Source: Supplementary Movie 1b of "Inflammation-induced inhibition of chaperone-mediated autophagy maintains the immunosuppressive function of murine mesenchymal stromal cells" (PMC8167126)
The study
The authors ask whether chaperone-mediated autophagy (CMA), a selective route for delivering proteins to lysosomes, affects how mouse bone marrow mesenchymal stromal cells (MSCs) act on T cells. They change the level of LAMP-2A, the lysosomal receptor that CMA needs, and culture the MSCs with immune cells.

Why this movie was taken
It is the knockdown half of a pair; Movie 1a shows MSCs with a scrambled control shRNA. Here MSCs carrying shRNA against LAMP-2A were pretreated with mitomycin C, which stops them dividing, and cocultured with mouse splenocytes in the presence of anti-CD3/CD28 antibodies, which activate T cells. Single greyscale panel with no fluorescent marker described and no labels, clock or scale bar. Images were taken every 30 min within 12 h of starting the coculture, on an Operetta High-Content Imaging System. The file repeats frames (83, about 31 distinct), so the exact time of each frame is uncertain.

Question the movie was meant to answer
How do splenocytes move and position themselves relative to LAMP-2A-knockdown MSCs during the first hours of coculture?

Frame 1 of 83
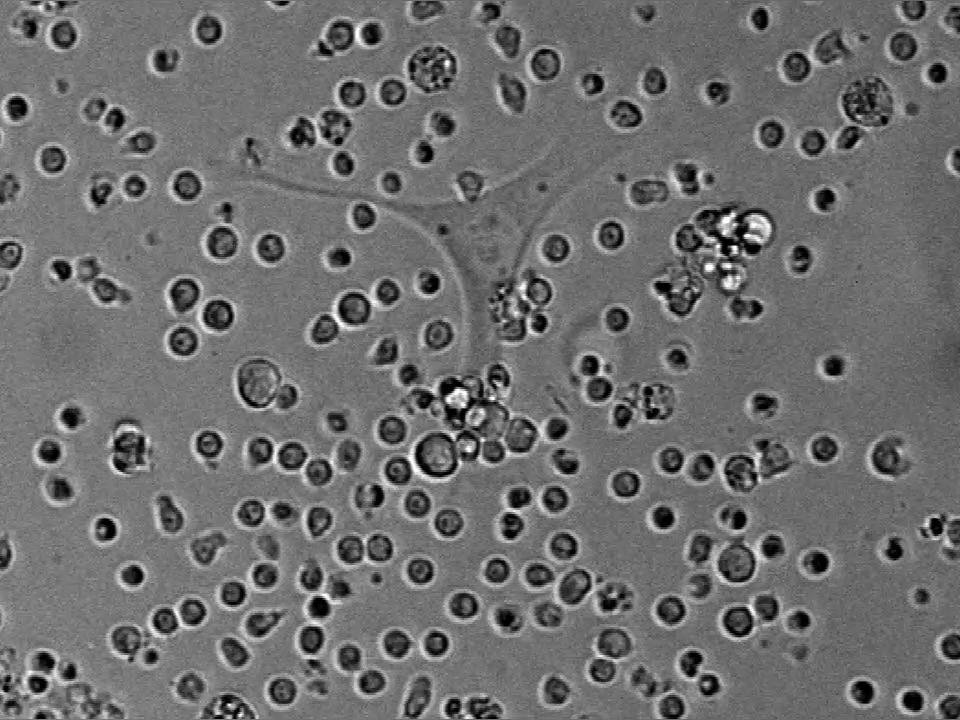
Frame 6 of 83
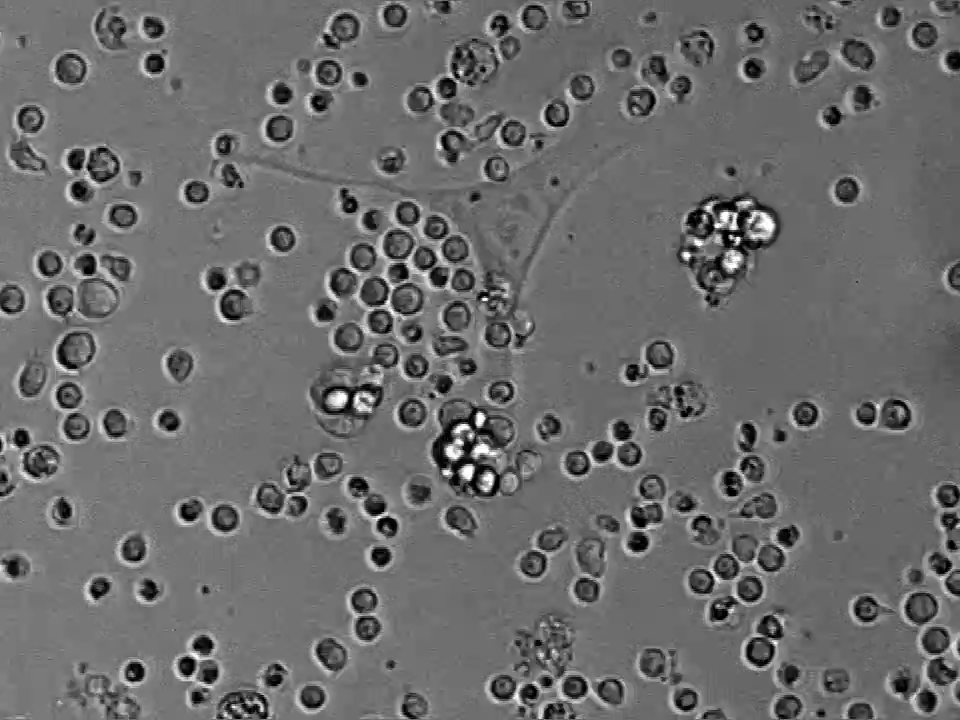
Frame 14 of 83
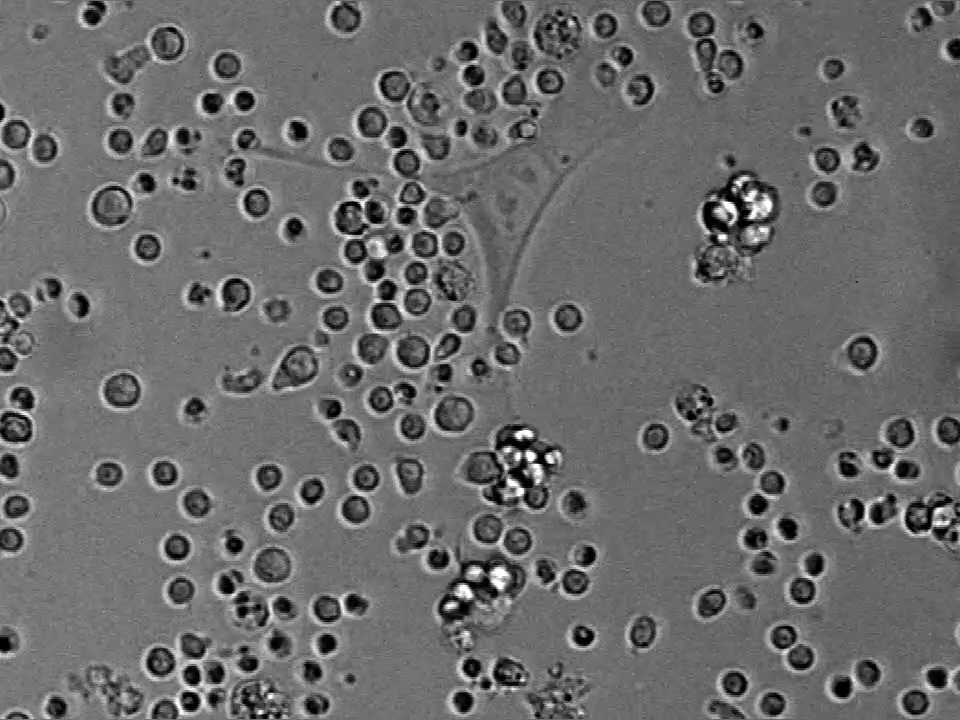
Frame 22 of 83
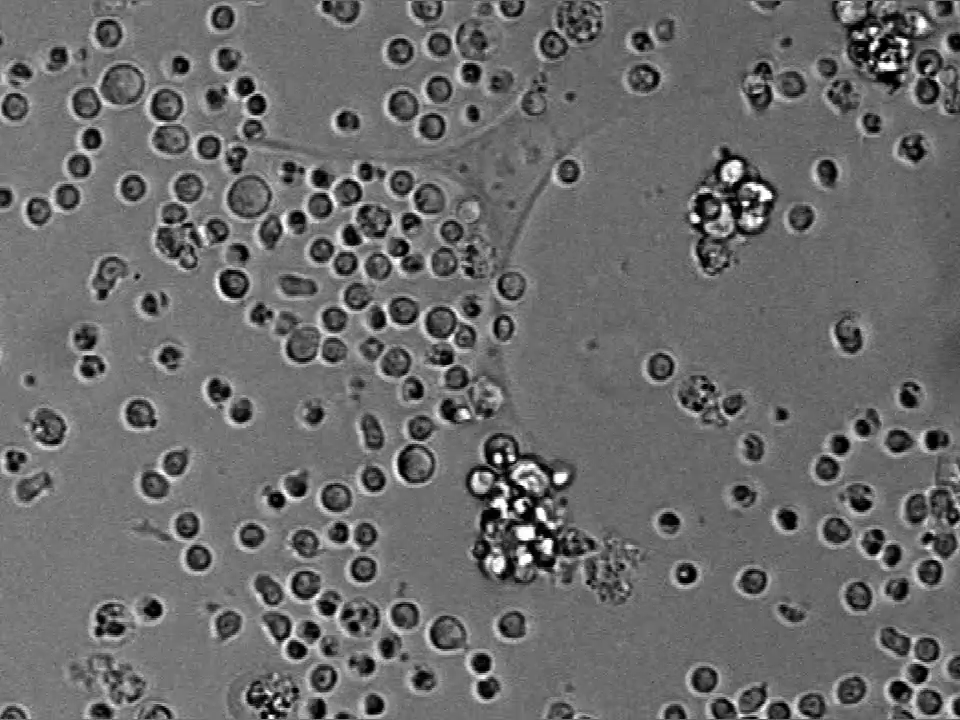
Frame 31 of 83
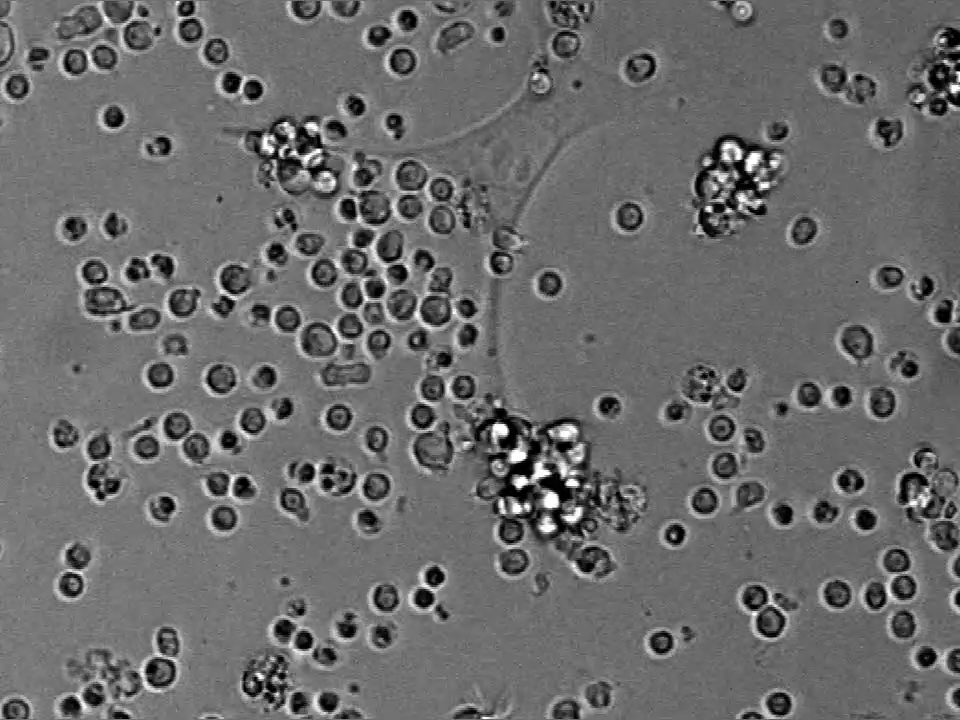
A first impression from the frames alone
One large granular cell seems to track in to the stromal cell, touch it, leave, return and end on its body. In the frames, every distinct image has a large, coarsely granular cell above the stromal cell. Relative to the stromal nucleus it stays several lymphocyte diameters above the upper edge (frames 1-22), approaches (31), sits on the upper arm (39-51), moves off (56-64), comes closer again (72) and lies on the body (81-82). Size and texture suggest, but do not prove, that it is one cell throughout. The notes treated these as separate visits by unidentified cells. Macrophage contact is known from other work to alter MSC behaviour. The inference is that a rare myeloid-like cell samples the MSC repeatedly, a different interaction from lymphocyte crowding. If so, the longest-lasting single-cell partner in this movie may not be a T cell.

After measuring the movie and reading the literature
A roaming grainy cell meets a stromal cell
One large grainy cell, probably the same one in all 11 distinct pictures, overlaps the stromal cell in 3 of them and ends on its body, but random wandering would bring it there about one time in eight, so nothing shows that it seeks out or samples the stromal cell.

The claim that a cell seeks out and samples the stromal cell failed the one test available. Keeping the observed step lengths but randomising headings, 13% of simulated tracks end in contact and 9% also have an earlier contact. Cell type and vitality cannot be tested without labels.

What is seen is simpler. The file holds 11 distinct fields. After stage drift is removed, a round, grainy cell about twice a lymphocyte's width is present above or on the stromal cell in all 11. A classifier trained on the other fields ranked it first in 8 and second in 3, with low scores in two of those. Two look-alikes followed by hand never came within 157 px. One cell throughout is likely, but a last step of 120 px, a border-cut cell in frames 31-38 and an unfollowed look-alike leave room for a swap.

It overlaps the stromal cell in 3 of 11 fields, as two episodes: the upper arm in frames 39-55 and the body in 81-83. Frames 14-38 are ambiguous because a faint sheet may already reach it. In between, it stands about 23-28 px off. Part of that separation is its own move, 65 px between frames 55 and 63. Part belongs to the stromal cell, whose upper edge withdrew 40-58 px between frames 46 and 80 while the granular cell occupied nearly the same place in both.

Neighbours did not flow with it: no common displacement matched its own in any of 10 steps, whereas a planted shift of half the neighbours was recovered in all 10. Transport by a few attached cells remains possible. A second granular cell wandered 295 px and a third 75 px, so roaming is not special to this one.

The best account is chance encounter by a roaming, perhaps phagocyte-like splenocyte beside a stromal cell that reshapes. A dying cell moved by its neighbours is the main rival. The 'longest-lasting partner' claim is not supported: a lymphocyte-like cell holds the right edge for four consecutive fields.

The control shows no equivalent landing, 0 of 1 movies, with clusters hiding part of that MSC. Nothing ties the event to LAMP-2A.

The paper does not describe this cell in the text, legend, Fig. 3 or supplements examined. The nearest opened paper, PMC3625565, filmed labelled myeloid cells repeatedly touching MSCs in marrow. What remains new is one unlabelled example in culture.

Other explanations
1. Different granular cells at different times: about 15%. For: 10 coarse steps, 120 px last step, rank 2 in 3 of 11 fields, an unfollowed look-alike at frame 5. Against: rank 1 in 8 of 11; two followed look-alikes stay at least 157 px off.
2. Dead or dying granular cell moved by attached neighbours: about 18%. For: round, bright and lymphocyte-like cells at its side, no spreading. Against: size and texture largely kept; no bulk local flow in 0 of 10 steps. Needs annexin V.
3. Directed, repeated sampling of the MSC by a myeloid cell: about 5%. For: starts about 100 px off and ends on the body. Against: random-heading probability 13% (9% with an earlier contact), n=1, 0 of 1 in control, moving edge.
4. Stage drift or repeated frames: under 2%.

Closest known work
Nearest, opened: PMC3625565, two-photon imaging in mouse marrow of labelled LysM+ granulocytes repeatedly contacting, swarming around and sometimes engulfing human MSCs. Same: myeloid cells touching MSCs repeatedly, live. Differs: in vivo, LPS, labels, 30 s intervals, many cells. Left as new here: only one unlabelled granular cell near one LAMP-2A-knockdown MSC in culture.
PMC6763726 (opened): monocytes phagocytose complement-coated MSCs; no tracking of one cell found in the passages read.
PMC3282758 (not opened, abstract opening): CD200+ MSCs suppress TNF-alpha secretion by macrophage-like cells.
PMC6478854 (not opened, abstract opening): contracting fibroblasts attract macrophages through fibrillar collagen.

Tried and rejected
Minimum-of-quadrants texture detector: 0 of 11, failed its positive control. Whole-field displacement histogram: peaks 0-13 px but weak (z 4-6) and mostly reports stationary cells, so it was replaced by the local test with a positive control. Local histogram peaks in the real data were z 3-5, many at the search border, and are treated as noise. Automatic edge scan failed in early fields where lymphocytes lie on the edge; only late values used. Hand track of a granular cell at the left stromal edge was not secure after f46. 'Longest-lasting partner' rejected as unproven: a lymphocyte-like cell sits near (500-520, 260-270) on the right edge in 4 consecutive fields, by eye, identity also untested. No micrometre speeds: no scale bar, uncertain interval.

